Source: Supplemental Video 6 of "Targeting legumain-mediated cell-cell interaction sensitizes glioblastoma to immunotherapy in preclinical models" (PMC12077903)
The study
The authors ask what LGMN does in macrophages and in glioblastoma cells, using LGMN inhibitors, gene knockdown, recombinant protein, cultured cells and mouse tumour models.

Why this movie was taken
It belongs to a set of live recordings measuring the speed of single macrophages with or without an LGMN inhibitor. By its number it should show primary bone marrow-derived macrophages from healthy female C57BL/6 mice, in the pair (Videos 5 and 6) testing the inhibitor C11 (1 µmol/L). It is probably the C11-treated well, with Video 5 the untreated control, but no label confirms this. Cells in a 96-well plate were imaged on an Incucyte every 15 min for 24 h (97 frames). The single grey panel is a label-free image; coloured circles and lines are overlays from the tracking software TrackMate, not fluorescence. The paper does not explain the colours, which run from blue at left to red at right. No clock or scale bar is visible.

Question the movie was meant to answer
How do these macrophages move over a day in culture, and does inhibiting LGMN make any difference to their speed?

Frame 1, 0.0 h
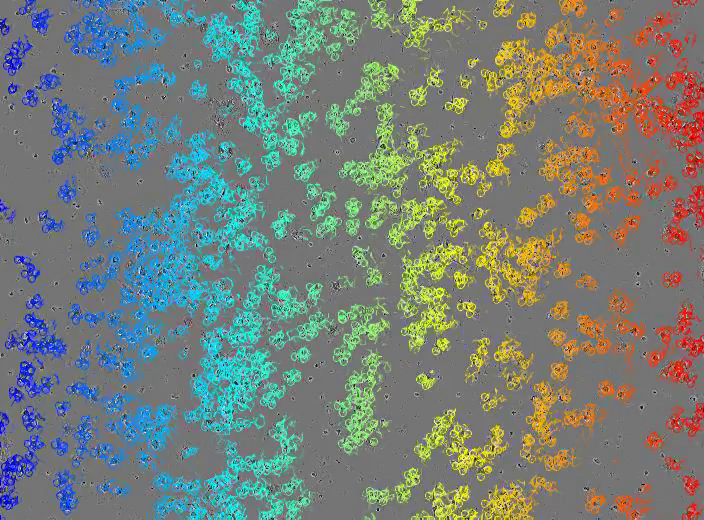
These are probably primary mouse bone marrow-derived macrophages on the floor of a culture well, likely with the legumain inhibitor C11. Macrophages crawl by polymerising actin to push out a leading edge, gripping the substrate through integrins and podosomes, and pulling the rear forward with myosin. With no imposed gradient, such cells usually wander, keeping one heading for a while and then turning.

Legumain is an asparagine-specific cysteine protease that works mainly in acidic endolysosomes, where it helps mature cathepsins. In other systems, it is also secreted and can act on matrix proteins such as fibronectin or signal through integrins. Blocking it could therefore alter adhesion turnover or motility signalling, which the speed measurements would reveal.

At the start, the macrophages are spread unevenly, in loose groups and strands separated by bare substrate. Several tracking circles often crowd together, marking either neighbouring cells or repeated detections of one cell, so they are not a reliable count. The lines already present at time zero probably show paths still to come, and the overlay's shading follows position across the well, so neither reports speed now. One frame cannot show motility or an inhibitor effect; that needs later frames and the control.

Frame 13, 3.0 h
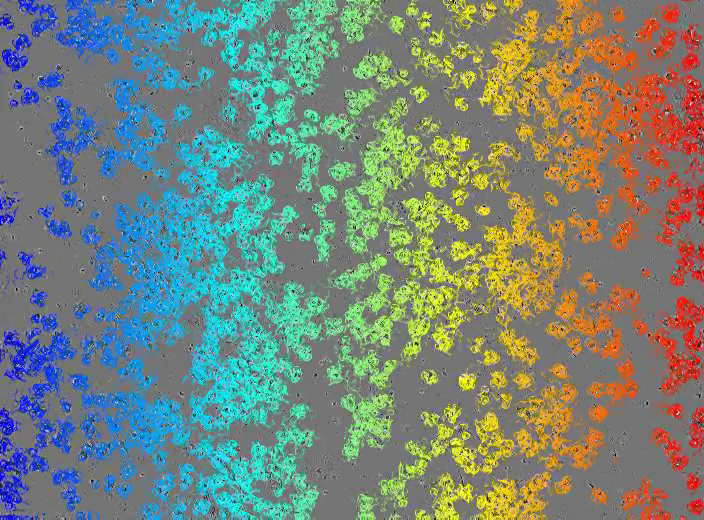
The macrophages are redistributing locally, without advancing as a front. Most of the original groups are still recognisable after three hours, but their edges have loosened and several bare gaps between them have narrowed. The clearest case is the open pocket below the dense group at upper right, which gains tracked cells gradually from the first hour onward. Groups spread in several directions with no shared heading, which fits wandering on a uniform substrate better than chemotaxis. Individual cells cannot be followed reliably where they are packed.

The groups also carry more, increasingly overlapping detections, and the tracked area rises from about 34% to 48%. Part of that rise is only the overlay filling in: it draws recent as well as upcoming paths, and at time zero there was no past to draw. Proliferation is an unlikely main cause over so short a time; one long-term bone marrow macrophage line doubles in about four days (PMC7378060). More probably, the macrophages are flattening and extending lamellipodia, so that one cell's textured body is detected several times, while some cells crawl out of the clusters.

The presumed untreated well (Video 5) also rises, from about 19% to 25%, so the gain is not specific to C11. It started sparser, so the two rises do not compare speed.

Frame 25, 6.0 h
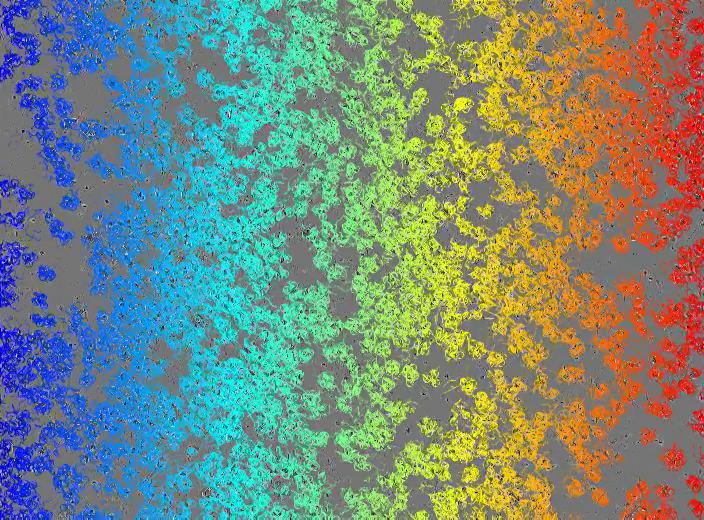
The macrophages are filling the space between groups by short local excursions and probably by spreading. Over these three hours tracked cells and their paths bridge many of the lanes that separated neighbouring groups, so the strands through the middle now join into a loose network. The change builds gradually and from several sides, again without a common heading.

Net travel looks small for some cells: several isolated clusters near the sparse left edge, and a few in the open area below the central group, stay close to where they were at 3 h, and the bare bay at the right is still open. That pattern fits cells that extend lamellipodia and wander, turning often, rather than ones migrating far. Detections also multiply inside groups that were already full, which supports the earlier guess that flattening cells are detected several times, so greater coverage need not mean more or faster cells. Slow movement here cannot be attributed to legumain inhibition without the control.

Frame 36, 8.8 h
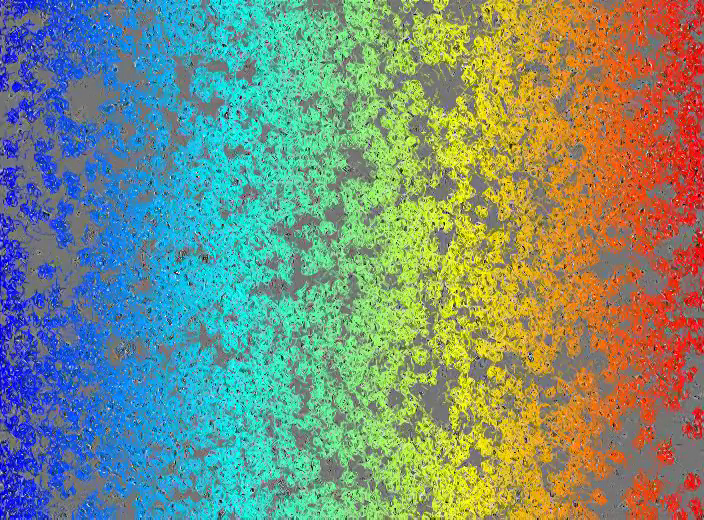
The macrophages are closing most of the remaining gaps, turning the loose network into a nearly continuous but still perforated layer. Cells at the borders of the bare bay on the right, which was open at 6 h, encroach on it from several sides, and the tracked share of the bay rises from about 40% to 70%. The sparse left margin fills steadily. Undirected crawling gives this outcome without any attractant, because more cells leave crowded areas than enter them.

Not every cell joins in: an isolated cluster near the lower right corner barely moves, and the gap near the top, right of centre, stays largely open. Macrophages probably differ in how firmly they adhere or how often they turn.

One apparent burst at 8.0 h is not cell movement. The whole field, untracked particles included, slips sideways by about one tracking-circle diameter and mostly returns 15 min later, carrying the circles off their drawn paths and briefly inflating coverage. The same sideways slip occurs in the other wells examined, so it comes from the stage or plate. Unless such shifts were removed, they would add false steps to every macrophage's track.

Dispersal may not explain all the gain. The "bare" areas already held small textured objects, so thin cells or processes there may simply have become detectable. Coverage therefore cannot stand in for speed or a legumain effect.

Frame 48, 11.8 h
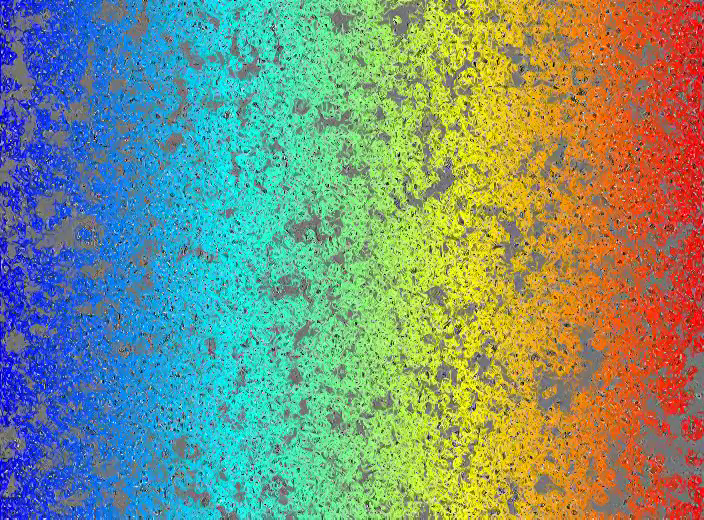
The macrophages now exchange space as well as fill it: old gaps close while new ones open, as expected of cells that keep crawling within a layer. The opening near the top, right of centre, which I described as staying largely open, breaks up and mostly fills by about 10.8 h. The one below it, lower centre, shrinks more gradually. Meanwhile a clearing appears right of centre at about 9.8 h and persists, another forms in the left margin from about 10.2 h, and a third, lower right, changes shape as its edges fill unevenly.

Lasting openings argue against coverage rising only through repeated detection, though lost detections could still mimic some. Probably cells retract their rears and leave without being replaced. Gaps still close faster than they open overall, so flattening, better detection or some division may contribute too. Motility evidently continues at midcourse, but its speed, and any C11 effect, remain unmeasured here.

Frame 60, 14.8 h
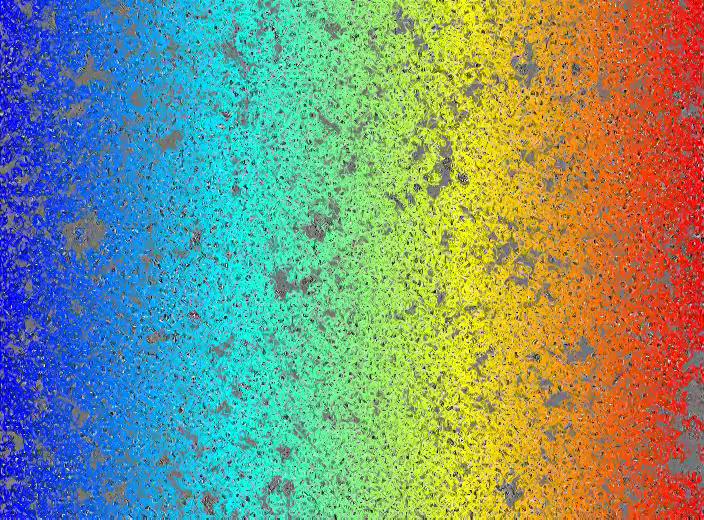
The macrophages keep invading the remaining bare patches from their edges, and closure now clearly outpaces opening. The two-lobed clearing at lower right shrinks steadily from all sides to two small remnants. The bay at the lower right margin fills more slowly, absorbing the clusters that had stood apart there, and the left margin also fills. Such gradual, many-sided infilling fits undirected crawling and spreading better than a response to one attractant.

Turnover continues: right of centre, one clearing shifts and widens until about 14.2 h, then breaks up, while the gap above it changes shape but stays open. Two central gaps and one near the left margin mostly persist, perhaps because the substrate there is less adhesive or flat, low-contrast cells go undetected.

Crawling alone would cover more area only if crowded groups thinned, which the overlay would hide. Cell flattening, improved detection or, by now, some division could contribute. None of this measures speed or isolates a C11 effect.

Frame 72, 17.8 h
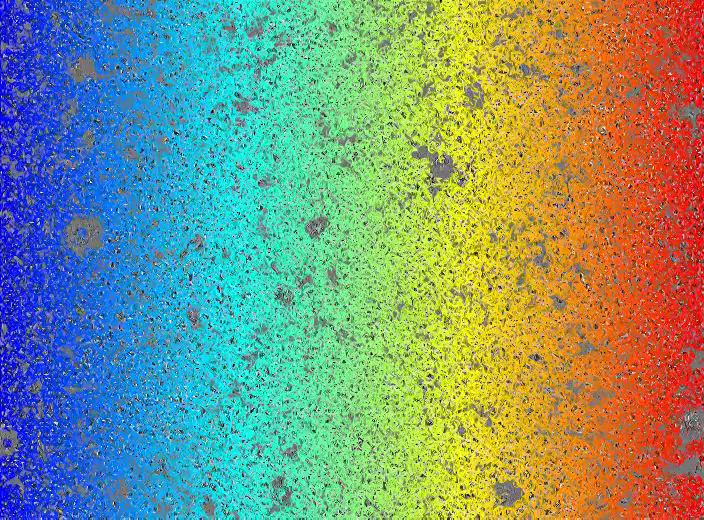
The macrophages have nearly filled the well floor, and the few openings that last are becoming compact and rounded rather than simply closing. The lower-right bay shrinks to separate remnants, while the lower of the two central gaps narrows and breaks up by 17.8 h. Right of centre and near the bottom, right of centre, two openings persist as more compact patches.

The openings are not all alike. The lowest remnant of the right-hand bay stays nearly as plain as the bare substrate of the first hours, so it is probably empty. The upper central gap and a rounded body just above that remnant are instead full of cell-like texture although nothing is tracked there, so some "gaps" are probably macrophages the software has stopped detecting.

Near the left margin, the persistent gap rounds up around a textured body that was already being tracked inside it by about 11.8 h. That body is mostly lost from tracking at about 16 h, and from about 16.2 to 17.8 h the patch settles into a ring around a detected core; a smaller ring persists lower on that margin. The ring's own faint texture supports a well-spread macrophage, its thick nuclear region detected and its thin lamella missed. A fused giant cell, or neighbours keeping clear of a clump or dying cell, would look similar. Cell speed and any C11 effect remain unresolved.

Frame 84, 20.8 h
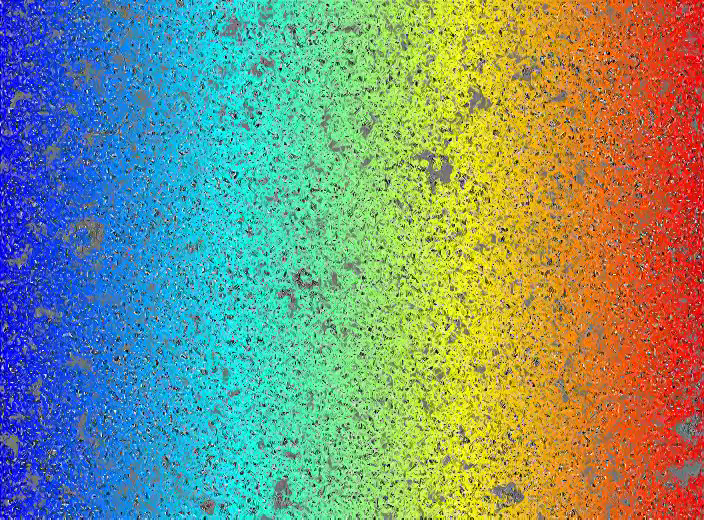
The macrophages have reached a near steady state: the layer still rearranges locally, but tracked area stays at about 93-94%. The rounded patch near the upper left margin thins from about 19.2 h and breaks up, while the upper of the two central gaps holds until about 20.2 h and is largely filled by 20.8 h. As that gap was textured, its filling may mean that a cell there was detected again rather than that cells moved in. A branched opening above centre appears by 18.2 h and fragments by about 20.2 h, so cells probably still retract and are replaced within hours. The openings right of centre and near the bottom stay put, though their outlines change.

The ring near the left margin also stays in place, but its rim is repeatedly breached and its core enlarges. It is roughly twice as wide as the isolated circle clusters of the first hours, each probably one cell, so a sessile, well-spread or fused macrophage with changing detection remains possible; neighbours intruding around a clump would look similar. The smaller ring below it loses its shape, so such rings are not all stable. Slower filling mainly reflects scarce free space, and is not evidence that cells, or C11-treated cells, have slowed.

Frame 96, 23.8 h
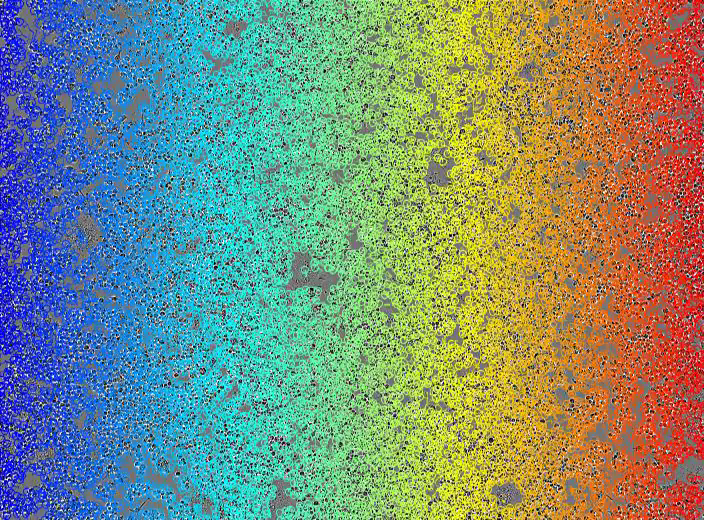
The macrophages end the day as a dense, nearly continuous layer with scattered openings, and they probably did not retreat together. Tracked area falls gradually from about 94% at 21 h to 82% at 23.8 h, fastest in the last hour, and small gaps appear everywhere at once. The presumed control (Video 5) and another well of the series (Video 7) lose tracked area over their last hour or two as well. Such synchrony fits the overlay: it draws paths for a few hours before and after each moment, and near the end the upcoming half runs out. Cells rounding up is not excluded but less likely. The crisp circles across the well at 23.2 and 23.8 h give way to strokes in the frame between, so they are a display flicker rather than a change in cell shape. Filling seen earlier was overstated, because gaps could be covered by paths cells had already taken or had yet to take.

Some rearrangement is probably real: the lower central opening enlarges by about 22.2 h and then persists, consistent with cells leaving without replacement. The opening right of centre also lasts. Near the left margin, the ring stays in place with a small tracked core, while its surround becomes more textured. A spread macrophage therefore remains possible, as do a clump or debris.

The movie supports local wandering, but only track measurements compared with the control can show whether C11 altered speed.

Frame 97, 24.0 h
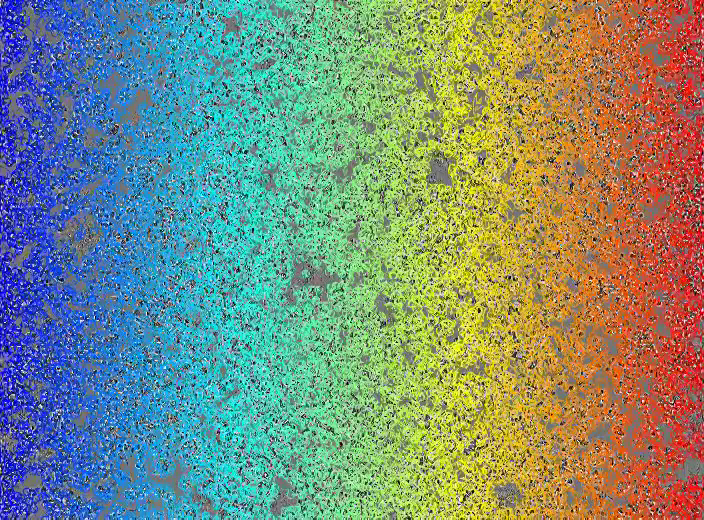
The macrophages show no clear change in organisation over this last 15 min. The lower central opening and those right of centre and near the bottom stay in place. The lower central opening loses some of its upper lobe and extends at its lower left, while the single tracked object inside it barely shifts. Small edge movements like these would fit lamellipodia extending and retracting, but one interval cannot separate them from changing detection.

The circles around cell bodies look broken and less distinct across the whole well at once. So uniform a change in one step is more likely due to the overlay or video compression than to cells changing shape together, and I would not read death or detachment into it.

The movie therefore ends with a crowded layer and a few lasting openings. It is consistent with undirected local movement, but whether C11 changes speed depends on track measurements compared with the control.

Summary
Macrophages crawl by extending actin-rich lamellipodia, gripping the substrate through integrins and podosomes, and pulling the rear forward with myosin. At 0 h, tracked macrophages lay in loose groups separated by apparently bare substrate. By 6 h the groups had joined into a network, and by about 9 h into a perforated layer, with gaps narrowing from several sides and no shared heading. From about 10 to 15 h some openings closed while others formed, which suggests continuing local exchange. Tracked area rose from about 34% to 93% by 17 h and then stayed almost steady, and a few openings lasted to 24 h.

Undirected crawling probably contributed, but it cannot explain such a large gain in coverage unless crowded groups thinned. Spreading of initially compact cells and better detection may have added to it, with division probably a smaller part. The overlay also exaggerates filling, because it draws both recent and upcoming paths; the gradual loss across the whole well after about 21 h looks like the upcoming paths running out, not cells retreating.

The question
The movie answers how the macrophages move only in part, and the inhibitor question not at all. The many-sided narrowing of gaps between 0 and 6 h, and the opening and closing of gaps up to 20.8 h, fit local, undirected wandering without a common front. Crowded detections prevent me from following single cells, and there is no scale bar, so I cannot give a speed or turning rate. The overlay's shading follows position across the well, not speed. The presumed untreated well (Video 5) fills in the same way, from about 19% to 72%, but it started sparser, so the fillings cannot be compared as speeds.

A stage effect also matters. The whole field jumps between frames, by up to about one tracking-circle diameter at 8.0 h, and the circles move with it. Over the first 8 h these jumps average about a fifth of a circle diameter per 15 min here and about a third in Video 5. If they were not removed before speeds were calculated, they would inflate speed more in the presumed control than in this well. Only stage-corrected track speeds from matched wells can show whether C11 slows the cells.

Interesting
First, the openings right of centre and near the bottom persist from 14.8 to 24 h while neighbouring gaps fill, and openings differ inside: a remnant at the lower right margin is nearly as plain as early bare substrate, while others hold cell-like texture but no tracks. Some late openings are therefore probably undetected macrophages, others truly empty. Confidence in persistence is fairly high, in this split moderate. Membrane dye and fibronectin staining would test it.

Second, near the left margin a textured, tracked body sits inside an untracked zone from about 11.8 h, which rounds into a ring by about 16 h, roughly twice as wide as an early isolated cell cluster, and is still recognisable at 24 h. It could be a spread or fused macrophage with an undetected rim, or a clump or dying cell with neighbours around it. Confidence is low; unprocessed images with nuclear, membrane and death dyes would help.

Third, detections multiply even inside full groups. The macrophages may still be attaching and flattening after plating, but the gain is not confined to the early hours: in Video 5 most of it comes after 9 h. Lasting spreading, improving detection or slow division would fit that better than attachment alone, and the first two would mix into measured speed. Confidence is moderate to low. Nuclear-labelled tracking, cell-area measurements and EdU would separate them.

